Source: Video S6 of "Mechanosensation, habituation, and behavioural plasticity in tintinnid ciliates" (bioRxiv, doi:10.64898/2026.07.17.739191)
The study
The authors collect live tintinnids, single-celled marine ciliates that live in a vase-like shell (lorica), from coastal plankton at Teignmouth, UK. They hold single cells on a suction pipette, apply controlled mechanical stimuli (touch with a fine glass probe, or vibration) and film the cells.

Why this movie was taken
It is an example from the vibration experiments. One Schmidingerella sp. cell, wild-collected and unlabelled, is seen in transmitted light in a single panel. The lorica is transparent, so the cell inside can be followed; the ciliary band (feather-like membranelles) is at the anterior end, at the lorica opening (top), and a stalk starts at the base of the main cell body. The dark object at the bottom is the holding pipette. The stimulus is a firm tap on the optical table, which shakes the pipette; no touch probe is used. Captured at 40 fps; the printed clock, in seconds, is relative to the start of the stimulus (0 s) and runs from -1.875 to 9.175 s. Scale bar 20 µm.

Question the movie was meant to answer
Do the cell body, stalk or cilia change after the vibration, and if so how and over what time?

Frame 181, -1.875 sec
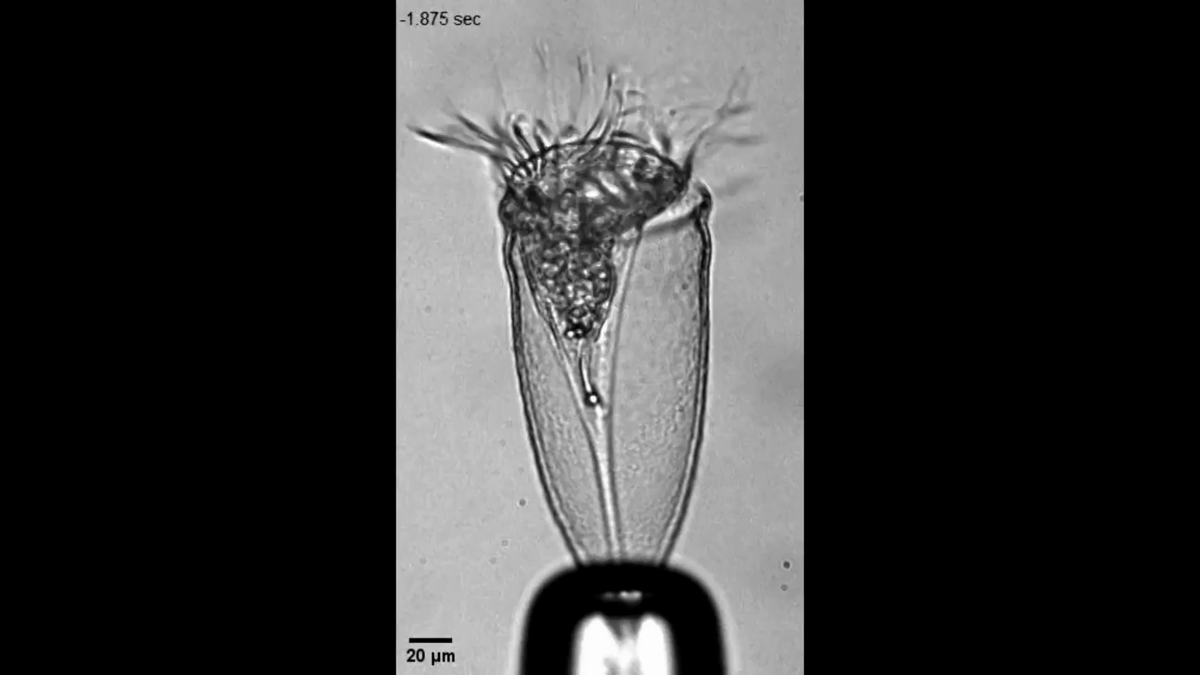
This tintinnid is a single cell that feeds and swims with a crown of membranelles, each a plate of many cilia beating as one unit. It lives anchored inside a lorica that it either secreted itself or, as a posterior daughter, kept from its parent (PMC11853588). In a free cell, the crown pulls the whole house through the water and draws small prey toward the mouth region. Here the pipette holds the base of the lorica, so the beat can only move water.

The cell is now extended, in what looks like its undisturbed feeding posture. The broad anterior end fills most of the lorica mouth and rises slightly above the rim, and the membranelles fan outward into open water, some blurred in a way consistent with beating. The body narrows to a granular cone, probably packed with food vacuoles and other inclusions. From its base a long, slender stalk runs straight down toward the bottom of the lorica, with a small refractile body lying along its upper part.

The tap will shake the lorica and cell without touching the membranelles. It asks whether vibration alone triggers retraction. In *Schmidingerella meunieri* a contractile myoneme occupies the posterior cell and stalk (PMC7384128), so the machinery for retraction is known in the genus. In *Vorticella* such contraction is powered by calcium binding to spasmin-family proteins (PMC6189993). Something similar may operate here, but this unlabelled movie cannot show it.

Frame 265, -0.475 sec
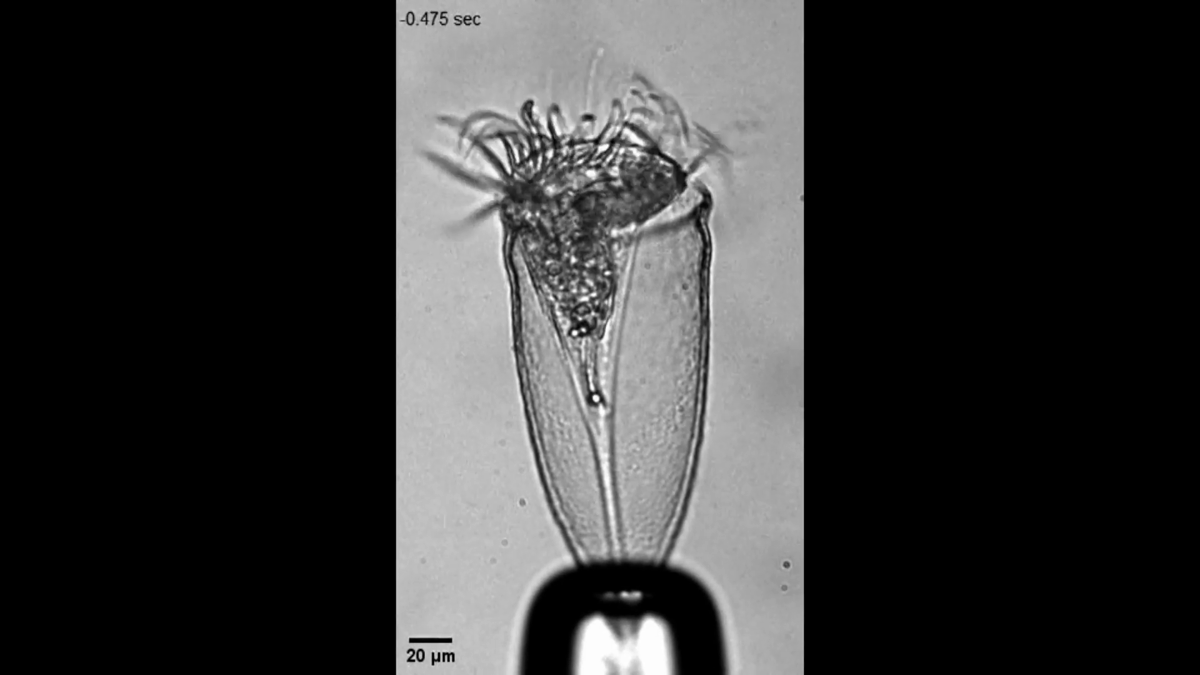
The cell keeps its crown beating while the body and stalk stay put, and this is the baseline before the tap. The membranelles change posture from frame to frame. On one side they swing between reaching up and outward and bending down past the lorica rim, while others curl into hooks over the oral end. This confirms the beating that the first note only inferred from blur. Neighbours sit at graded angles, as expected for a metachronal wave, in which each plate beats slightly after the one beside it; in ciliates this usually comes from hydrodynamic and basal coupling. The sampling is too sparse to give a beat rate or wave direction.

The striped pattern across the oral end fades and partly returns, probably because membranelles sweep through the view there. The anterior end stays at the lorica mouth and the stalk stays long and straight, so neither the hold nor spontaneous activity is triggering retraction in this interval.

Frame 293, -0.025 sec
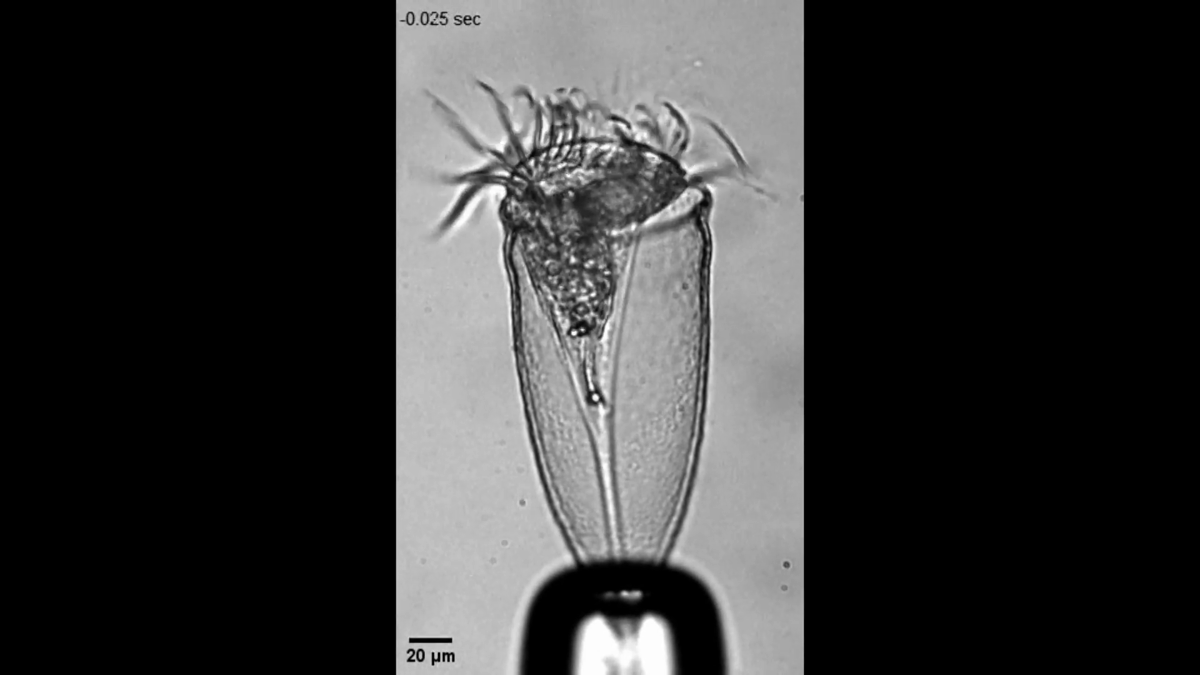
The membranelles keep beating up to the tap, although they appear almost still in the last moments before it. From -0.475 to about -0.25 s the plates seem to move between hooked, outstretched and raised postures. From -0.150 s to the current frame they keep a similar fan: raised plates on one side, neighbours bent outward and down, and curled plates over the oral end, with shrinking differences between frames.

This stillness is more likely a sampling effect than a pause. A companion high-speed recording of another *Schmidingerella* shows its crown beating at about 36 Hz, rising toward 45 Hz during a ciliary reversal. Images taken 40 times a second would make a beat near that rate seem frozen or slow. The same apparent freezing occurred earlier in this cell's baseline, from about -1.65 to -1.3 s, and the most strongly bent plates are still smeared in the frozen frames. A true brief pause cannot be excluded.

The drift between frozen and quickly changing appearance could mean that the cell varies its beat rate slightly, or reverses its beat briefly, but neither can be resolved here. The cell body stays at the lorica mouth and the stalk stays extended, so nothing in the baseline foreshadows retraction.

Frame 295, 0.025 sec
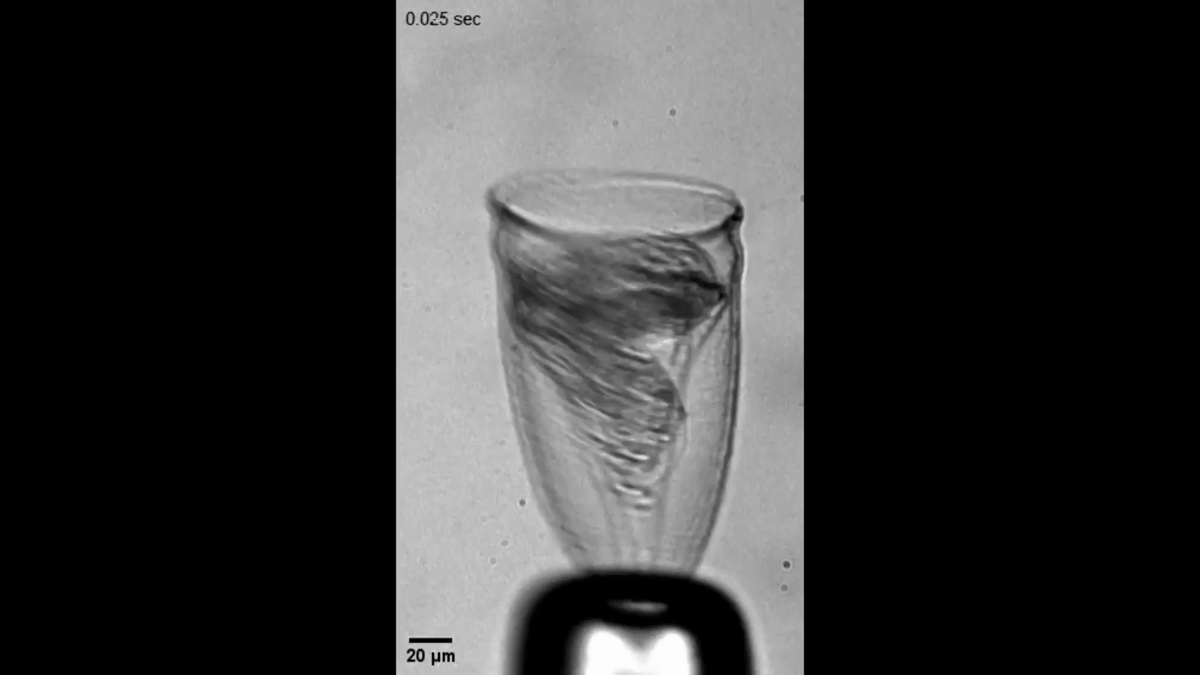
The cell has retracted: within 50 ms of frames spanning the tap, it pulled itself entirely inside the lorica. The anterior end, which stood above the rim, now lies below an open, empty mouth, and no membranelles remain outside. Dark, slanting strands near the front of the body are probably the membranelles folded inward, though shaking during the exposure smears them and the granules, so their exact arrangement and any twisting of the body cannot be judged.

The overhanging edge of the oral end has dropped by nearly 60 µm, so the average speed is at least about 1.1 mm/s. The body now reaches deep into the lorica, where the extended stalk used to run, and looks no shorter. This points to stalk shortening as the main driver. In *Schmidingerella meunieri* the contractile myoneme lies in just these parts, the stalk and posterior cell, and fibre bundles link it to the oral apparatus (PMC7384128). Passive shaking would not explain this one-way withdrawal toward the stalk's attachment. The speed fits calcium-triggered contraction of spasmin- or centrin-like filaments, as in *Vorticella*, but that remains a guess here.

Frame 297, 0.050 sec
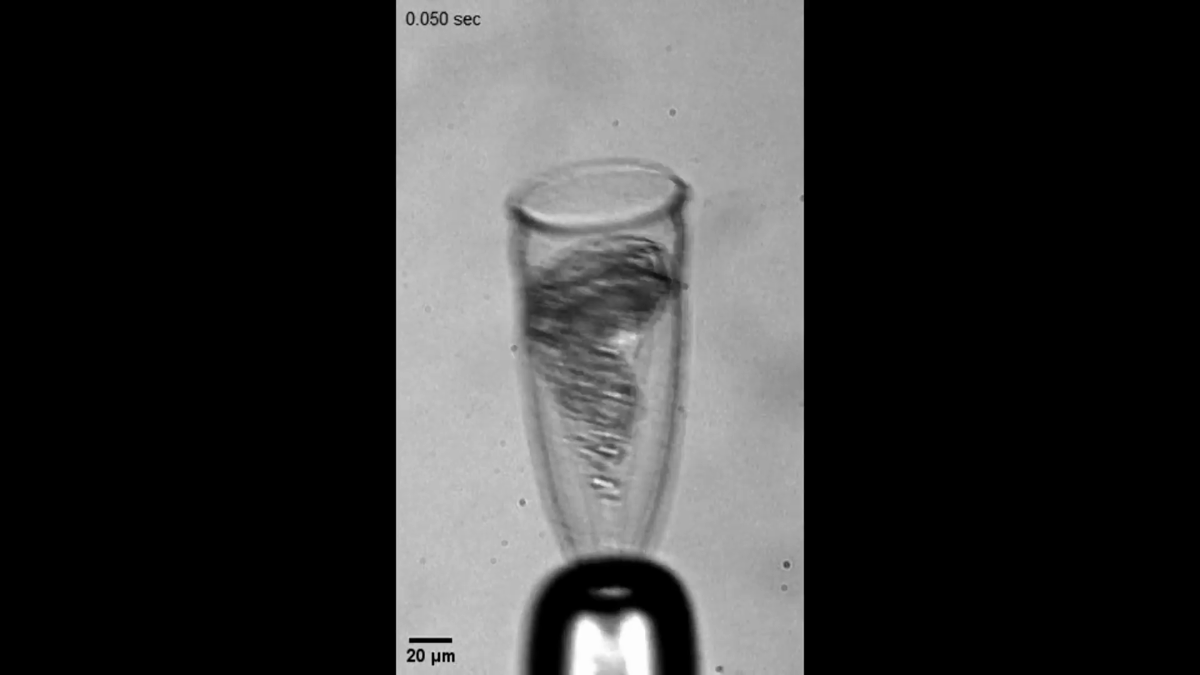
The cell stays fully withdrawn while the shaking continues, so the fast phase of retraction was essentially over by 0.025 s. The lower end of the visible body keeps nearly the same distance from the pipette, a little under 30 µm. The anterior end's height also changes by no more than smear and lorica tilt could produce. The body's seemingly broader outline at 0.025 s was largely sideways shaking during the exposure, since the rigid lorica looked wider too, so its narrowing now is not evidence of body contraction.

The membranelles remain inside as a dark, slanting bundle, probably folded over the oral end. No extended stalk is clear below the body. The smear also hides where the granular cone ends and the shortened stalk begins, so the upper stalk may be gathered into what looks like the body's lower end.

Stopping so abruptly suggests that the contractile system reached its limit or the body met resistance inside the lorica. In *Vorticella*, sustained calcium keeps the stalk contracted; a similar hold here is a guess.

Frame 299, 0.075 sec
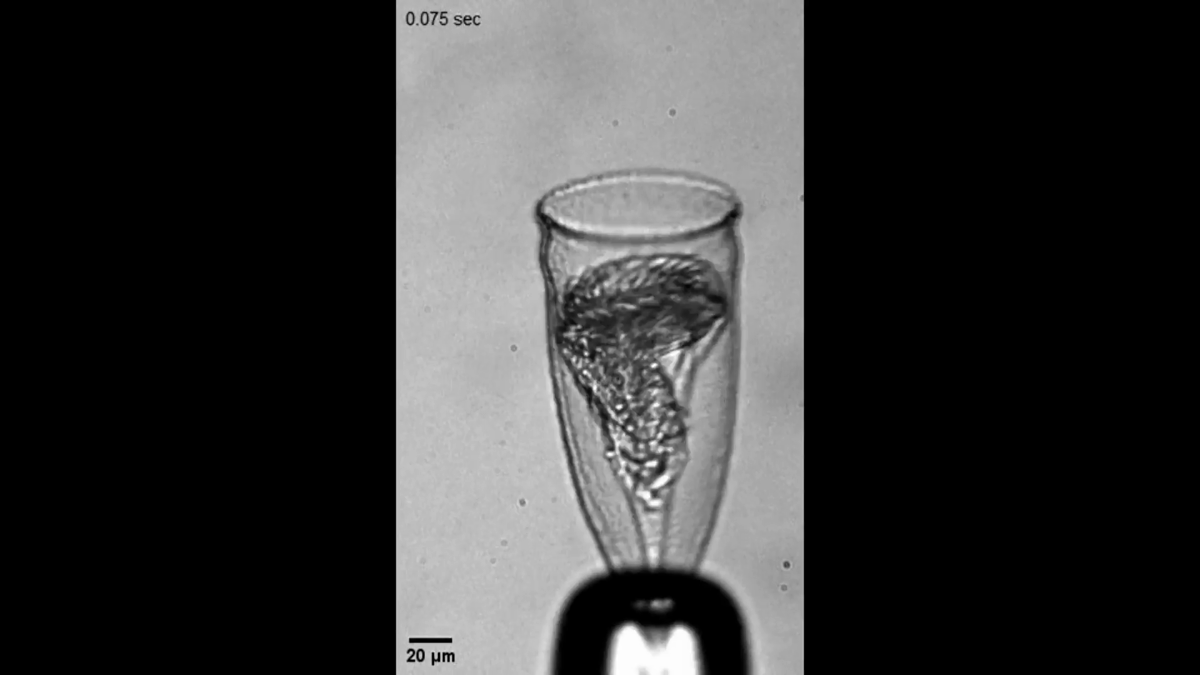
The cell holds its full withdrawal as the pipette swings back, and a momentarily sharp exposure shows how the retracted body is arranged. A short, clear, tapering segment, probably the lower part of the shortened stalk, now links the body to the base of the lorica. It is a little under 30 µm long where visible and much broader than the slender stalk before the tap, with faint crosswise ridges. Above it, between about 30 and 50 µm from the pipette, the densest granules give way to bright crosswise folds. This zone is probably the upper stalk and hindmost body surface crumpled together, so the granular cone itself ends higher than the body's outline suggests. Thickening and wrinkling are what an attached stalk would show if it shortened at constant volume, which strengthens the case for stalk contraction as the driver. Coiling, as in *Vorticella*, is not evident.

The membranelles lie as overlapping curved strands folded over the oral end, packed into a dome below the rim. The body's lower end keeps its distance from the pipette, so neither further contraction nor re-extension is evident. Oblique dark lines cross the body, perhaps folds in a compressed or twisted cortex, but the earlier smear prevents dating them. Whether the cilia are beating cannot be judged here.

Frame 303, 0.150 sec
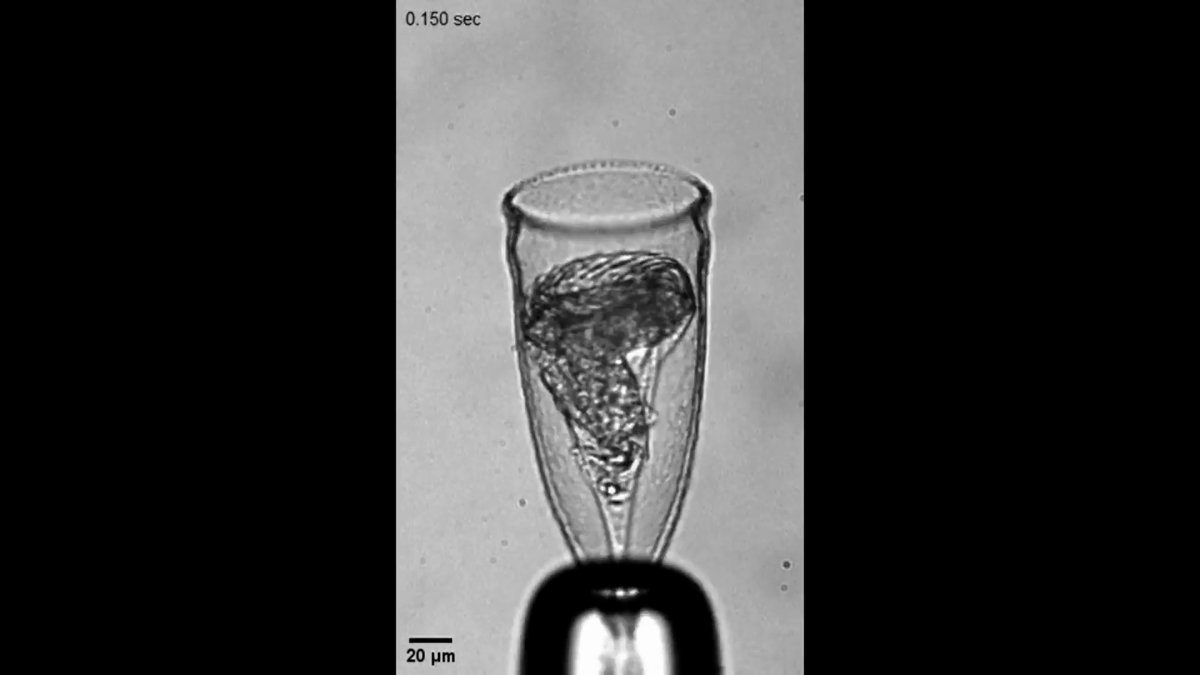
The cell holds its contracted state, with no sign of re-extension 0.15 s after the tap. Measured from the pipette, the lower end of the wrinkled body stays a little under 30 µm away, and the folded anterior end stays well below the rim. The small difference in its height is within what lorica tilt and a focus change could produce.

The sharper view supports the earlier reading of the stalk: the short, tapering segment below the body still carries faint crosswise ridges and has not begun to lengthen or thin. A round refractile body now stands out just above this segment, about 33 µm from the pipette. It is probably the bead that lay along the upper stalk, about 76 µm from the pipette, before the tap. If so, the bright folds between it and the dense granules are the shortened upper stalk and tail of the cell.

The membranelles now resolve as closely packed, nearly parallel strands arched over the oral end. They keep much the same folded layout, so any beating is probably weak or stopped, though small movements cannot be excluded. A sustained calcium signal, or slow relaxation of the contractile filaments, could maintain this hold; both are guesses.

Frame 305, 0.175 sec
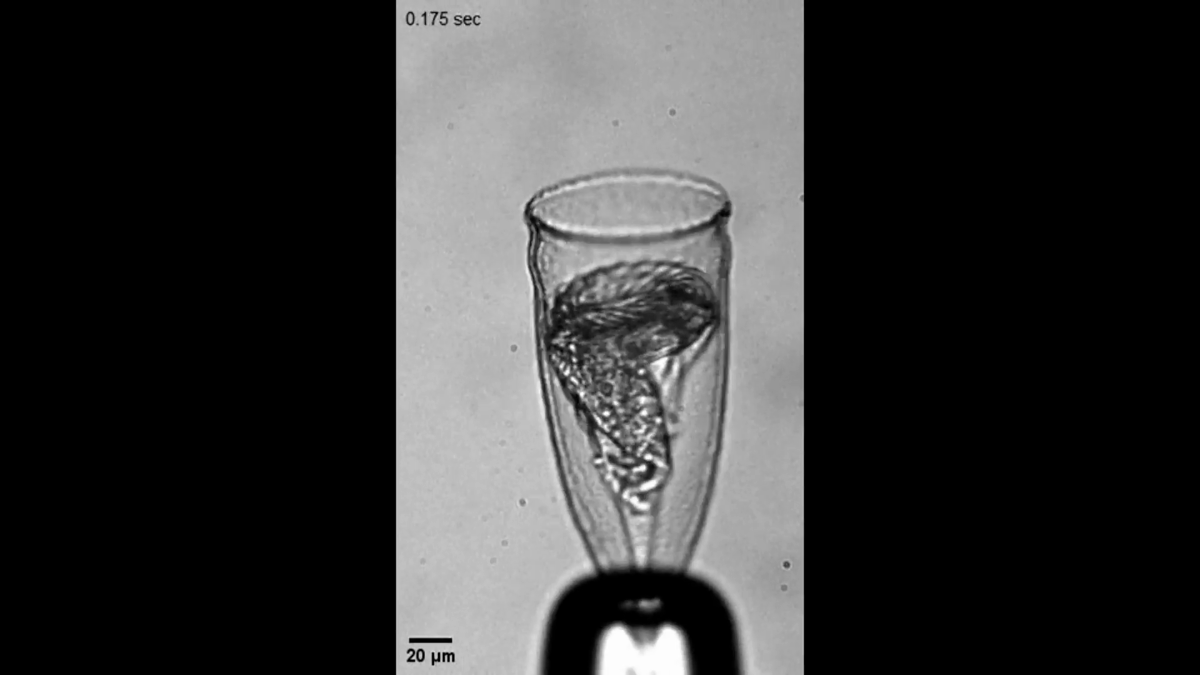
The cell stays contracted while the tap's vibration is still ringing. In 25 ms the pipette and lorica swing about 10 µm sideways, and the cell travels with them almost as a rigid unit. The body's wrinkled lower end is still a little under 30 µm from the pipette, and the stalk below it remains short, broad and faintly ridged, so neither further shortening nor re-extension is evident. With the response apparently near its limit, continued shaking has little left to trigger.

The membranelles still arch over the oral end. They now appear as a dark oblique band of fine strands beneath a paler dome, but the lorica rim and pipette also changed focus, so this is probably a different optical section through the same bundle rather than a ciliary stroke. An oblique dark line across the granular cone persists from 0.150 s and is sharper here, which favours a real surface structure, perhaps a cortical fold or a row of body cilia.

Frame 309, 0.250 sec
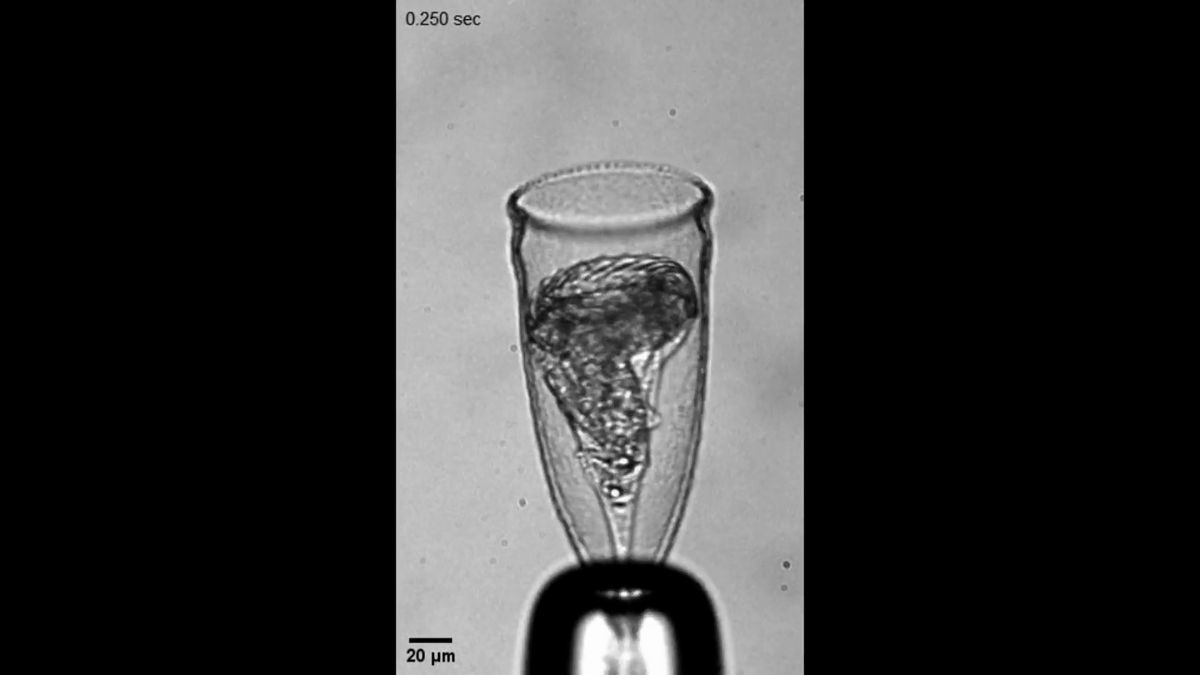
The cell maintains its contraction a quarter of a second after the tap, even as the pipette swings back another 8-9 µm. The body's wrinkled lower end is still a little under 30 µm from the pipette and the folded anterior end keeps its height above it, so the stalk has neither shortened further nor begun to re-extend. The hold has now lasted several times longer than the withdrawal, which points to a contractile state that is slow to reset; lingering calcium or slow filament relaxation remain guesses.

The membranelles keep almost the same strand pattern from 0.175 to 0.225 s, when focus is nearly matched, strengthening the case that their beat is arrested or very weak. By 0.250 s the focal plane has shifted and the dark band gives way to the parallel strands seen at 0.150 s, supporting the optical-section explanation.

The stalk's outline now runs smoothly into the edges of the body, suggesting that it is continuous with the cell surface rather than a separate tether.

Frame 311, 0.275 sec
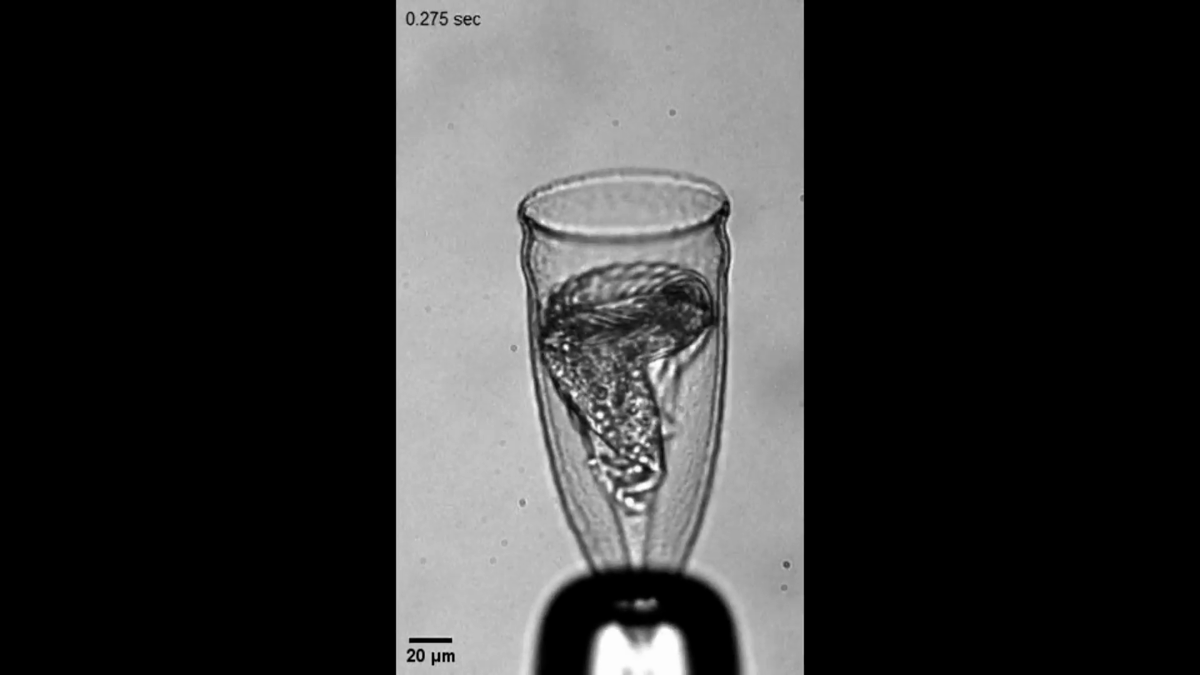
The cell stays fully contracted at 0.275 s, with no sign of relaxation. The lorica and pipette swing about 7 µm sideways and the cell is carried with them: the body's wrinkled lower end is still a little under 30 µm from the pipette, and the stalk below it remains short, broad and tapered. Any recovery is therefore too slow to show over 25 ms.

The dark oblique band of membranelle strands seen at 0.175 s is back, alongside a refocused lorica rim. Its return with the swing further supports different optical sections through one folded bundle, rather than a ciliary stroke, so the membranelles have given no clear sign of resumed beating.

This focal plane refines the last note's smooth join: on one side the body's edge meets the lower stalk at a sharp angular shoulder, and bright crosswise bars fill the zone between the dense granules and the stalk. The surfaces still look continuous, but probably buckle there because the upper stalk has shortened within that zone, although packed inclusions could also produce the bars.

